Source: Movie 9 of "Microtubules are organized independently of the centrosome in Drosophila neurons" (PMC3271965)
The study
The authors ask whether the centrosome has a role in organizing microtubules in Drosophila neurons in vivo, using centriole markers, a centriole duplication mutant (DSas-4) and laser ablation, in embryos and larvae.

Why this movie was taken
It is the axon recording from the DSas-4 mutant; companion movies show the mutant dendrite and the control dendrite and axon. A class I ddaE sensory neuron in a living, mounted larva is filmed by confocal microscopy. EB1-GFP, expressed with one copy of the 109(2)80 Gal4 driver, binds growing microtubule plus ends, which can appear as moving spots (comets); the direction a comet moves reports the orientation of that microtubule. Single panel, apparently inverted greyscale (darker = more EB1-GFP). The cell body and axon of one neuron are labelled in the first frame; other labelled cells and processes are also in view. The printed clock runs from 0 to 168 s, 105 frames (about 1.6 s per frame). Scale bar 10 µm.

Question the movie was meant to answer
Are there EB1-GFP comets in the axon of this mutant neuron, and in which direction do they move relative to the cell body?

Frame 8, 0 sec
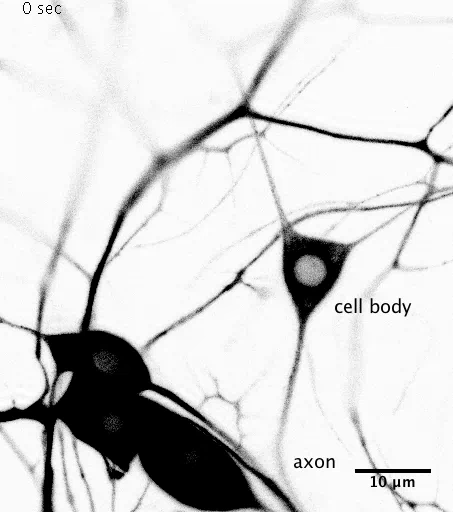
A sensory neuron in a living larva is maintaining its polarized shape on a microtubule scaffold, and the experiment asks whether that scaffold keeps its order without normal centrioles. The class I neuron ddaE has a compact soma, with thin dendritic processes leaving its upper corners and a single axon tapering from the opposite pole toward the bundled processes beside the neighbouring cells. In other work on Drosophila neurons, axonal microtubules point plus ends away from the soma, whereas most in the main dendrites point toward it. EB1 binds only growing plus ends, so comets should travel outward in a normal axon. DSas-4 is needed for centriole duplication; if a centriole-based centrosome organized these microtubules, its loss could reduce growth or mix comet directions.

At this moment the mutant neuron has a recognizable axon and dendrites, so gross polarity has formed. EB1-GFP fills the cytoplasm and is lower in the nucleus, the pale disc in the soma, which fits a large soluble pool alongside any tip-bound protein. The axon carries uneven signal, but one frame cannot separate comets from uneven filling, or give direction. The neighbouring cells, probably other sensory neurons of the cluster, are too saturated to reveal comets in their somata.

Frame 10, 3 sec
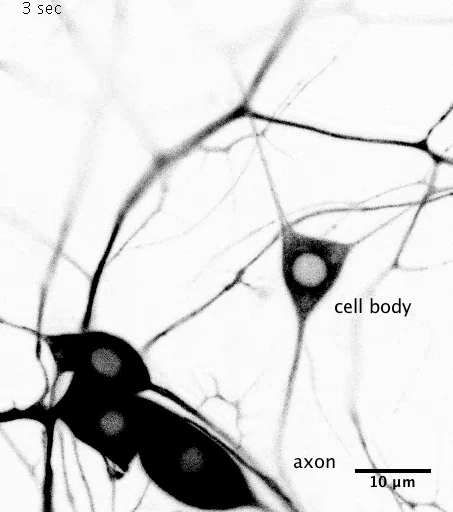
The mutant neuron keeps its soma, dendrites and axon unchanged over these three seconds, and no comet can be followed along the axon. Microtubule growth is therefore still undetermined: neuronal plus ends in other fly studies advance roughly 0.1 to 0.2 µm per second, so a comet would have moved well under a micrometre, little more than the grain of the signal in the axon.

EB1-GFP looks weaker in the soma of ddaE, and the nuclei of the neighbouring neurons stand out more clearly. Because unconnected cells change together, this is probably bleaching or a slight focal shift rather than EB1 leaving microtubules or nuclei. With less saturation, ddaE's cytoplasm is visibly uneven, with more EB1-GFP around the nucleus than toward the dendrite bases and axon exit. That could reflect differences in cytoplasmic depth or organelle content, and it does not by itself identify a site of microtubule nucleation.

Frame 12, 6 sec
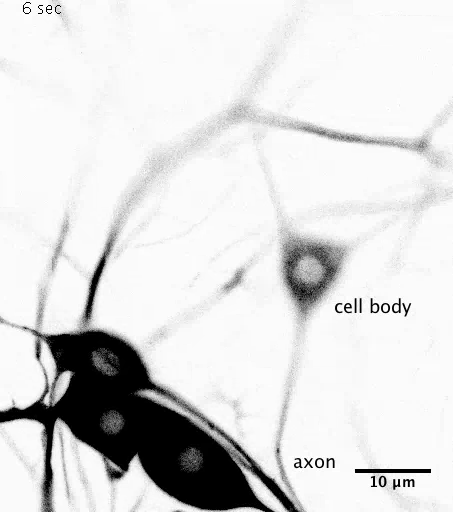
The neuron has not visibly changed its microtubules here. The optical section has moved through the tissue, probably inward and probably by refocusing, since nothing shifts sideways as it would in a larval contraction. The dendrites of ddaE and its neighbours blur together, while the distal axon sharpens where it bends to join the neighbouring processes. This fits known anatomy, with da neuron dendrites spread just beneath the epidermis and axons running deeper toward the nerve. The nuclear disc of ddaE also looks smaller and less crisp, as expected if the section has left its widest level. Focus explains this second loss of soma signal, but not the drop by 3 sec, when the soma and nuclei stayed sharp while ddaE's nuclear signal fell by about a third; rapid early bleaching remains likely for that one.

At the axon's bend, EB1-GFP forms a small concentrated spot. It could be a plus-end comet, but a kink or slight swelling full of soluble protein would look the same, and no displacement can be followed yet. Comet direction remains undetermined.

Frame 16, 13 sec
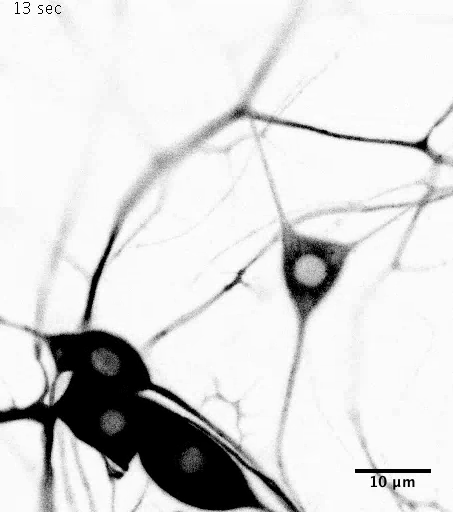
A microtubule in the mutant axon is growing away from the soma. The EB1-GFP spot seen at the bend at 6 sec advances about 1.5 µm along the axon toward the bundle by 12 sec, roughly 0.3 µm per second, while the axon around it stays in place. A kink or swelling would not travel, so the spot is a plus-end comet, and this microtubule points plus end out. It is lost at 13 sec because focus leaves the bend, so its end was not seen.

Focus jumps back toward the dendrites between 12 and 13 sec: ddaE's two dendrites and the neighbours' fine branches sharpen together, while the distal axon softens. EB1-GFP in ddaE's soma recovers at the same moment to about its level at 3 sec, so the dimming at 6 sec was optical and implies no loss of EB1 from microtubules. The nuclei do not regain their brightness at 0 sec, which keeps bleaching as the likely cause of the earliest drop. The proximal axon, now sharper, carries fairly continuous signal, probably mostly soluble EB1-GFP that makes comets there harder to see.

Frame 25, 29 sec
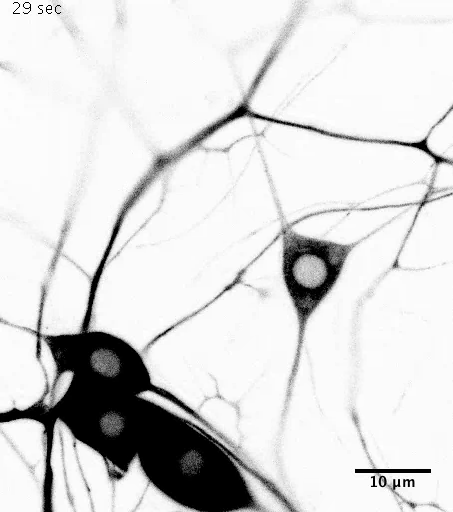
A second microtubule grows outward along the mutant axon, so the direction seen by 12 sec was not a single chance case. A dense EB1-GFP point about 8 µm from the soma at 16 sec reaches about 10.5 µm by 29 sec, at roughly 0.17 µm per second, within the usual range for fly neurons. The point stays narrow as it moves, as expected of a plus-end cap, and the soma and branch points do not shift with it. No point runs toward the soma. Growth here does not need to start at the soma to have the outward orientation; the comet came into view well along the axon, though focus was wrong earlier and its origin cannot be known.

The dendrites of ddaE's neighbours sharpen together, mostly by about 22 sec, while the distal axon softens. Focus therefore has moved further into the dendritic layer, and the branches have not gained EB1. In ddaE's soma, the nucleus is crisper and paler patches appear near the axon exit and one dendrite base. Organelles excluding EB1-GFP probably cause them, though thinner cytoplasm could too; neither reading points to a centrosome.

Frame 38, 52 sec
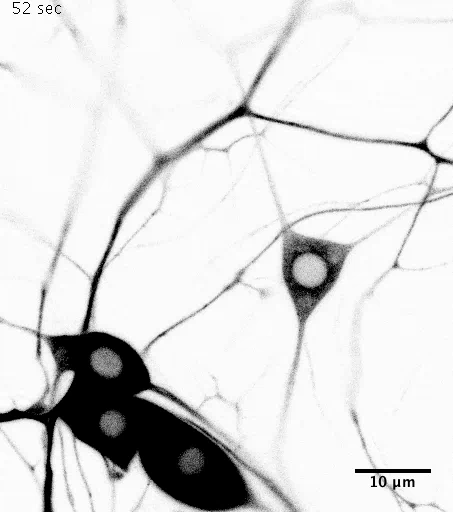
The mutant axon keeps adding microtubule length in the outward direction. One faint comet moves through the softly focused distal half, from about 13 to 16 µm from the soma between 31 and 52 sec, and another sets out near 8 µm at about 40 sec and has gained about 1 µm. Both are weak against soluble EB1-GFP and show mainly as consistent drift over many moments. No point drifts toward the soma. In the neighbours' dendrites the order is opposite: along a side branch of the thick dendrite, comets travel toward the parent dendrite and its cell body, so these branches carry minus-end-out microtubules. Axon and dendrite therefore still differ in polarity in this mutant.

EB1-GFP in ddaE's nucleus and the neighbours' nuclei drops together by about a tenth between 29 and 31 sec, as the distal axon softens further. So abrupt a change is not bleaching; a small depth or illumination change is likelier. The slower fading of the soma afterwards is probably bleaching. The paler patches near ddaE's axon exit and dendrite base persist throughout, which fits settled organelles or thinner cytoplasm better than transient noise.

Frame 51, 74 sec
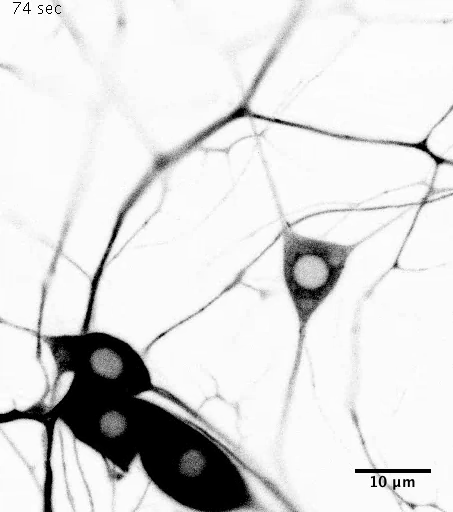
Several microtubules are growing outward in the mutant axon at the same time. The comet that set out near 8 µm at about 40 sec reaches about 11 µm by 71 sec at 0.1 µm per second. The faint distal one nears the bend, about 20 µm out, by 74 sec, and a third appears near 12 µm at about 62 sec and moves on. Their different starting places and speeds argue against tissue drift, which would carry all of them together. No comet moves toward the soma.

At the base of ddaE's upper dendrite, a small, dense EB1-GFP point appears at about 73 sec and lies about half a micrometre further out along that dendrite by 74 sec. It moves along ddaE's dendrite and across the neighbour's branch that passes here, so it is probably a plus end growing from the soma into the dendrite, against the usual dendritic direction. In class I neurons with normal centrioles, about a quarter of comets that reach a dendrite entrance do go in (PMC7394546), so one such event is no sign of a mutant defect.

Around 64 sec the neighbour's thick dendrite blurs while ddaE's thin dendrite and distal axon sharpen, then partly recovers, so those intensity changes reflect focus rather than EB1 redistribution. ddaE's soma and its paler patches persist.

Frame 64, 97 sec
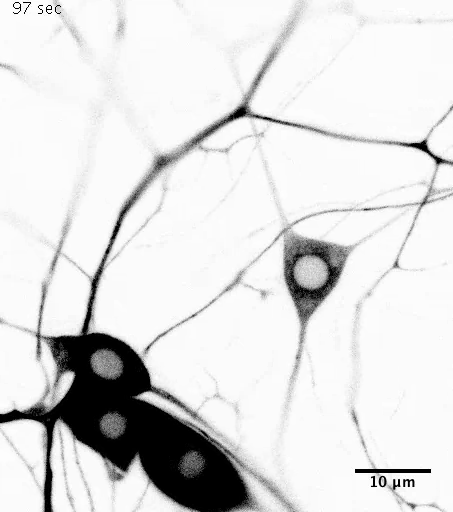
A microtubule plus end that first shows just outside the soma is growing steadily down the mutant axon. This comet is about 2 µm from the soma at 74 sec and just under 6 µm at 97 sec, moving about 0.16 µm per second without a visible pause; the denser stretch in the proximal axon at 97 sec is this growing end. Another comet further out advances from about 13 to 16 µm over the same interval. Both travel away from the soma, and no point travels toward it.

The point at ddaE's upper dendrite base moves about another half micrometre outward along the dendrite by 78 sec, making roughly 1 µm in 5 sec, then fades. Its path fits a plus end that entered the dendrite and soon stopped or left focus. In other class I neurons, growing ends from the soma often fail at dendrite entrances (PMC7394546); a stall is possible here but cannot be told from loss of focus.

The neighbour's thick dendrite blurs around 80 to 85 sec and recovers by 90 sec, a reversible focal shift. In ddaE's soma, the paler patches are less distinct by 97 sec; organelles may have shifted, or the section lies at a slightly different depth.

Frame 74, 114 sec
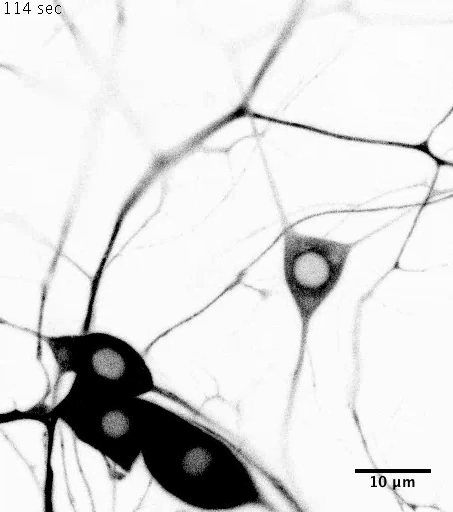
The mutant axon's clearest growing end keeps going outward: the comet near 6 µm at 97 sec is about 8 µm from the soma by 114 sec, still at about 0.16 µm per second. It has now run more than 6 µm from its first appearance beside the soma, too far and too steady for a local thickening or noise. A fainter comet ahead of it reaches about 17 µm by about 105 sec and is then lost in the softly focused distal axon. Outward orientation is therefore supported by repeated, independent growth events.

The tissue itself shifts between 109 and 114 sec. The neighbours' thick dendrite blurs while the axon bundle beside their somata sharpens and ddaE's distal axon can be followed further toward it, so the section probably lies deeper again. The neighbours' nuclei move sideways by about 0.3 to 0.6 µm and ddaE's distal axon by about 0.8 µm, while ddaE's soma moves about 0.3 µm. A small, uneven body-wall movement, perhaps a weak muscle contraction, would explain this better than refocusing alone. The sideways part cannot mimic growth, because a comet advances along the axon.

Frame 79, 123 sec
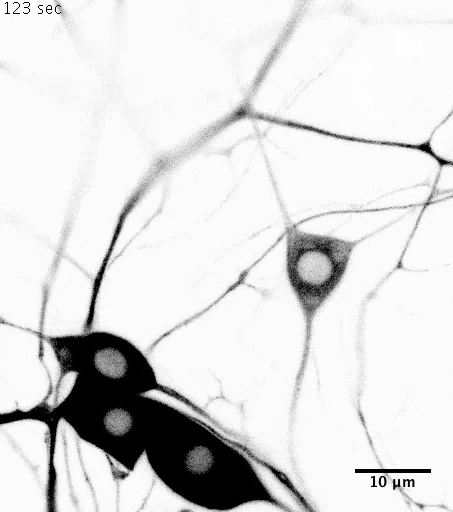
The same microtubule continues to grow outward while the body wall shifts around it. The comet that left the soma region at about 73 sec is near 9 µm from the soma at 121 sec; the denser points seen several micrometres out at 120 to 121 sec belong to this run. It has covered about 7 µm in 48 sec, then is no longer distinct by 123 sec, when the section changes depth. The microtubule may have stopped growing there, or may simply have left focus.

Between 121 and 123 sec ddaE's soma moves about 0.6 µm toward its dendrites and its distal axon swings sideways by about 0.9 µm, while the neighbours' nuclei move only about 0.3 µm. The neighbours' thick dendrite fades as the axon bundle beside their somata resolves into separate strands and ddaE's distal axon becomes easier to trace, so the section has gone deeper rather than EB1 moving between compartments. In ddaE's soma, the paler patches near the axon exit and a dendrite base are distinct again in much the same places. That favours a depth change over the organelle movement I allowed at 97 sec.

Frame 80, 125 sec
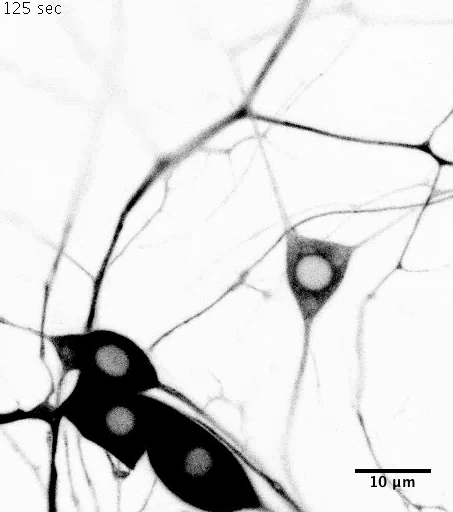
The body wall springs back, and this mechanical movement accounts for most of what changes in the mutant neuron. In under two seconds ddaE's soma returns about 0.6 µm toward its axon side, almost exactly undoing its shift at 123 sec, and its distal axon swings back sideways by about 0.7 µm. The lowest neighbour moves about 0.2 to 0.3 µm with them, while the nuclei of the other two neighbours move about 0.4 µm the opposite way. Several dendrite branch points hardly move. A brief, weak muscle contraction and release probably moves the somata and axons while the dendrites stay anchored near the epidermis. The neighbours' thick dendrite sharpens again, so the section is shallower there and EB1 need not have moved.

A typical fly comet would advance only 0.2 to 0.4 µm here, less than the tissue moved, so this step alone adds nothing about growth in the axon. The paler patches in ddaE's cytoplasm travel with the soma, which supports settled organelles or thin regions over noise.

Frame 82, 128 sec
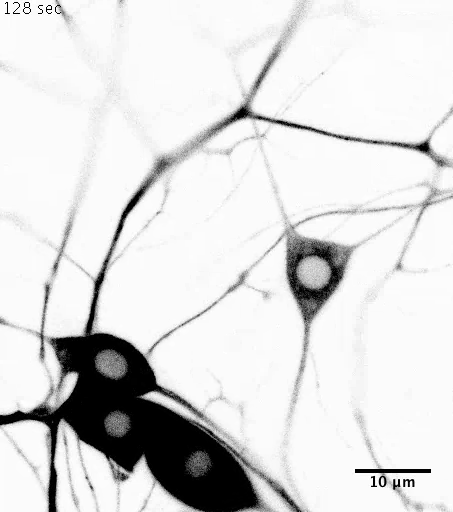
The body-wall movement continues, but its load has moved from ddaE to its neighbours. ddaE's soma and most dendrite branch points now hold still, while the two upper neighbours' nuclei slide about half a micrometre toward ddaE's axon side, starting by 127 sec, and the lowest neighbour shifts less. At 125 sec those two nuclei had moved slightly the other way, so the cluster may be settling back or catching up after an uneven muscle pull; no muscle is visible to decide.

The branch on ddaE's far side from the neighbours blurs, mostly after 127 sec, as ddaE's own thin dendrites and proximal axon become clearer. The tissue has probably tilted or sunk relative to the section, so the clearer axon does not mean it gained EB1.

No advancing point stands out in the mutant axon over these three seconds, in which a typical fly comet would cover only about 0.3 to 0.6 µm. That is too short to say growth has paused, and it does not weaken the outward runs already seen up to 121 sec.

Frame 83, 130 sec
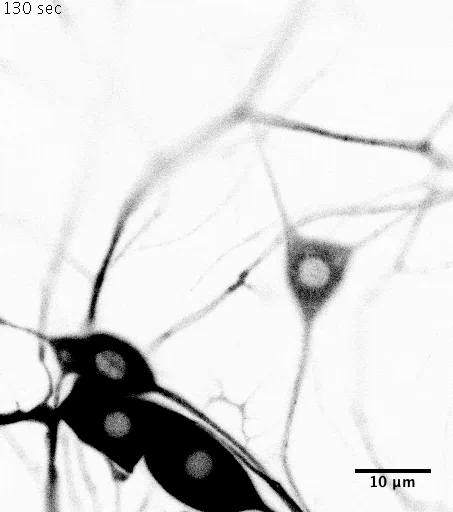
The neurons now sit at a different depth in the section, with little sideways movement: ddaE's soma and its neighbours' nuclei stay nearly in place, so the body-wall movement has mostly stopped or is now along the viewing axis. Dendrites on both sides of ddaE blur, while its distal axon, the axon bundle and a small twig between them sharpen. That pattern fits a deeper section across most of the field, more than the tilt I allowed at 128 sec. ddaE's nucleus is slightly smaller in section and its paler patches are less distinct, again as expected from depth and without any change in EB1.

The mutant axon can now be followed from soma to bend and on toward the bundle, and two dense EB1-GFP points stand out in it, about 12 µm from the soma and about 17 µm, just before the bend. They are probably growing plus ends brought into focus rather than newly formed. Two seconds would carry a typical fly comet only about 0.2 to 0.4 µm, so this step cannot give their direction, but the improved depth makes them good points to follow.

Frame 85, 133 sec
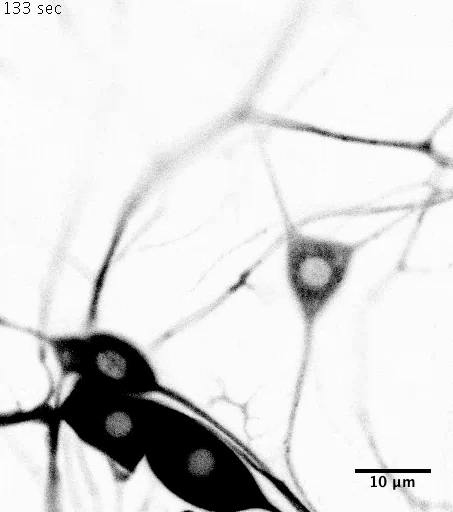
Two microtubules in the mutant axon are growing outward at once, now that the section holds the distal axon in focus. Between 130 and 133 sec the point just before the bend advances nearly 1 µm along the axon toward the bundle, roughly 0.2 µm per second, and the point near 12 µm advances about 0.3 µm. The soma moves almost nothing along the axon's direction, so this is growth and not tissue sliding. The spot now at the bend is the leading comet passing through. Like the spot at 6 sec it travels, so the two need no fixed kink or swelling to explain them.

The body wall is still relaxing or being pulled unevenly, so the movement I thought had mostly stopped by 130 sec continues at a smaller scale. ddaE's soma shifts only about 0.2 µm, but its distal axon moves about 0.4 µm sideways, and the lowest neighbour moves with it. The neighbours' thick dendrite softens near its soma, so the section probably tilts or deepens there, with no need for EB1 to redistribute.

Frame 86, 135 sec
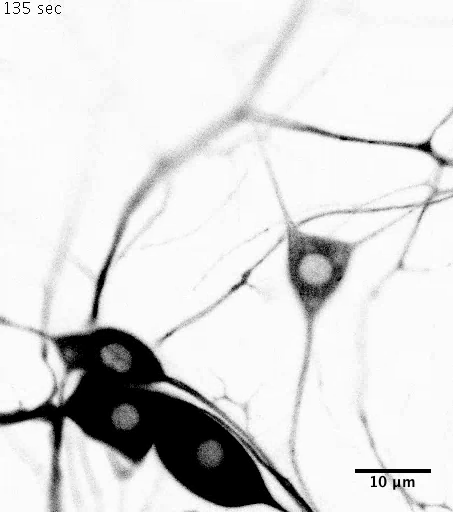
The body wall makes its largest movement of these recent steps, so the pull was not simply dying down as my 133 sec note implied. In about two seconds the neighbours' nuclei slide 1 to nearly 2 µm toward the dendrite side and toward ddaE, the lowest one furthest. ddaE's soma moves about 0.4 µm and its distal axon swings sideways by roughly 0.7 µm, while dendrite branch points and the small twig hardly move. This graded shift more than reverses the neighbours' slide at 128 sec, as expected if a muscle pulls or recoils beneath dendrites held near the epidermis; no muscle is visible.

Dendrites on both sides of ddaE sharpen, so the section is shallower again and EB1 need not have moved. The paler patches in ddaE's cytoplasm return too, again favouring settled structures.

The comet at the bend of the mutant axon is still distinct, carried sideways with the axon. The tissue moved as far as a plus end would grow in this step, so its advance cannot be read from these two seconds alone. A new dense EB1-GFP point has also become distinct at ddaE's soma edge, on the side away from the neighbours, and may be a plus end growing along the cell cortex.

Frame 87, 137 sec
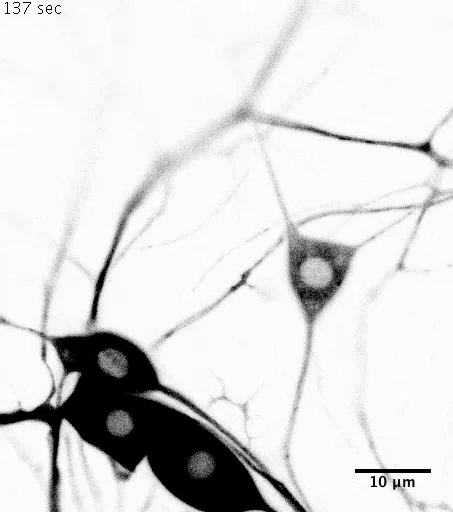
The body wall springs back: this step nearly undoes the one I described at 135 sec, so the tissue is being displaced and returned elastically rather than carried steadily one way. The neighbours' nuclei slide roughly 0.8 to 2 µm away from the dendrite side, the lowest again furthest. ddaE's soma follows by about 0.4 µm toward its axon side, and its distal axon swings back by about 0.8 µm. Dendrite branch points and the small twig barely move, which again fits dendrites held near the epidermis above a layer that slides. A brief muscle twitch and its release is the likeliest cause, though no muscle is visible and quicker movements between frames would be missed.

Microtubule growth in the mutant axon carries on through the twitch. With the soma back almost where it was at 133 sec, the comet at the bend lies about 0.7 µm further out than it did then, so it kept growing at about 0.2 µm per second while the axon was bent and released. The axon stays continuous, and the pull has not visibly damaged it or its growing end. The dense point at ddaE's soma edge also persists as the cell moves.

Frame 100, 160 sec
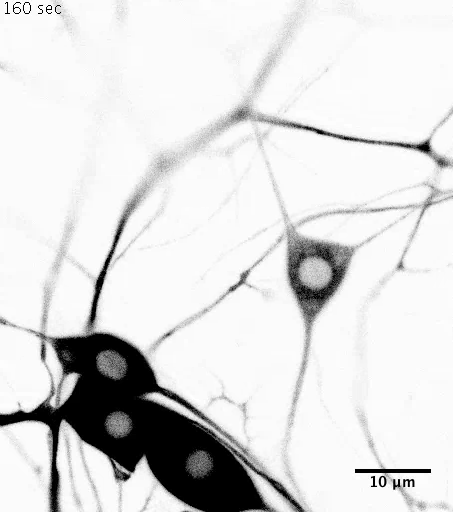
With the body wall settled, outward microtubule growth shows most clearly in the mutant axon. The comet at the bend rounds it and continues toward the bundle until about 151 sec, having gone from about 17 to 22 µm from the soma since 130 sec at 0.2 µm per second. Behind it, the comet near 12 µm reaches about 14.5 µm by 156 sec, and another goes from about 10 to 11.3 µm between 140 and 158 sec. None moves toward the soma. The neighbours' nuclei end only about 0.2 to 0.3 µm from their 137 sec positions, so the tissue cannot have produced these runs.

The dense point at ddaE's soma edge travels about 2.5 µm toward the axon side by 151 sec, at roughly 0.17 µm per second. It is probably a plus end growing along the cortex toward the axon, as many somatic comets do in other class I neurons, where Golgi-derived microtubules are guided to the axon (PMC7394546); its start point here is unknown.

Between 153 and 156 sec the neighbours' branch reaching toward ddaE sharpens along its length, and by 160 sec ddaE's nucleus is slightly wider and its distal axon bend softer, so the section is shallower. The paler patches in ddaE's cytoplasm become harder to see, probably because they occupy a limited depth.

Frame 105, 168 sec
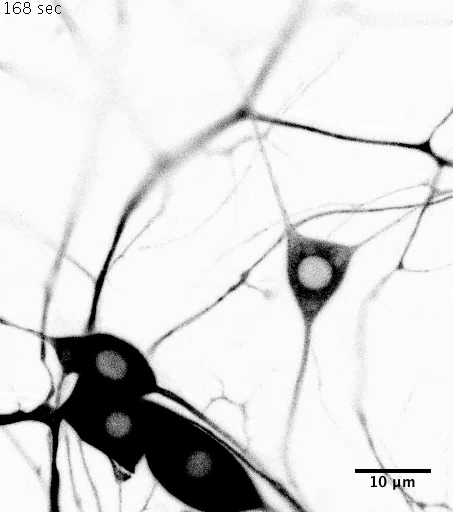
The mutant neuron ends the recording with its soma, dendrites and axon intact, and with no new comet distinct enough to follow in the axon over these eight seconds. Earlier runs have ended or blurred: the section is shallower, and a plus end would cover only about 1 to 1.5 µm, so this gap is no evidence that growth has stopped. Nothing reverses the pattern seen up to about 158 sec, when every axonal run I could follow went away from the soma. In this one neuron the axon's microtubules therefore keep a plus-end-out order despite the DSas-4 mutation, though no centriole marker shows whether the cell lacks centrioles.

The neighbours' dendrites and a short side twig sharpen together, mostly by 163 sec, and ddaE's nucleus widens slightly while its distal axon stays soft, which fits a still shallower section without EB1 redistribution. ddaE's paler patches return near the axon exit and dendrite bases, so a shallower section alone does not explain their fading at 160 sec. Their recurrence in similar places favours settled organelles or thin cytoplasm.

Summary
A sensory neuron in a DSas-4 mutant larva keeps a soma, thin dendrites and one axon throughout 168 s, and its axonal microtubules keep growing outward. EB1-GFP comets run along the axon from 6 s to about 158 s, several at a time, against a large soluble pool that makes them faint. One appears just outside the soma at about 73 s and covers about 7 µm by 121 s; another rounds the bend between 130 and 151 s. In the neighbours' dendrites, comets move the opposite way, toward the cell bodies. At ddaE's upper dendrite base, one plus end moved about 1 µm outward at 73 to 78 s and then faded. From 135 s a dense point moved about 2.5 µm along ddaE's soma edge toward the axon.

From about 111 to 137 s the tissue moved unevenly. Somata and distal axons shifted while many dendrite branch points stayed nearly still; shifts at 123 and 135 s were each nearly undone in the next frame, probably muscle twitches and release. Focus changed repeatedly (6, 13, 123, 130 s), which decided which part of the axon could show comets. Growth at the bend continued through the twitch at 135 s.

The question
Yes: the mutant axon has EB1-GFP comets, and every one that could be followed, at least eight, moves away from the cell body. Most speeds are 0.1 to 0.2 µm per second, with one brief run near 0.3. No inward run was found. The axon is therefore plus-end-out, as in class I neurons with normal centrioles (PMC7394546), and as the companion control axon also shows, with mainly outward comets at similar speeds. This argues against a need for normal centriole duplication in setting or keeping axonal polarity, but it is one neuron, no marker confirms that its centrioles are missing, and comet number was not compared statistically with controls.

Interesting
1. Axon and dendrites stay oppositely ordered in the same mutant tissue: axonal comets go outward, while those in the neighbours' dendrites go toward the cell bodies, as in other larval da neurons (PMC3570434). Confidence is high for the axon and for those branches, lower for ddaE's own dim dendrites. Kymographs from many ddaE dendrites with a centriole marker would test it.

2. A plus end seems to grow along ddaE's soma edge toward the axon (135 to 151 s), while another enters a dendrite only briefly (73 to 78 s). In other class I neurons, microtubules arising at the somatic Golgi are guided toward the axon and mostly kept out of dendrites by Kinesin-2 (PMC7394546). That this operates here is a guess from two events; a Golgi marker and Kinesin-2 knockdown in the mutant would test it. The paler patches in ddaE's cytoplasm, which move with the soma, could be organelles, but their identity is unknown.

3. Somata and distal axons slide while many dendrite branch points hold nearly still (123 to 137 s). Dendrites may be anchored near the epidermis; integrin-dependent dendrite adhesion to matrix is known in class IV neurons (PMC4391025). The differential movement is clear; anchoring is a guess, because depth changed too. Fast volumetric imaging with reduced integrin adhesion could test it.

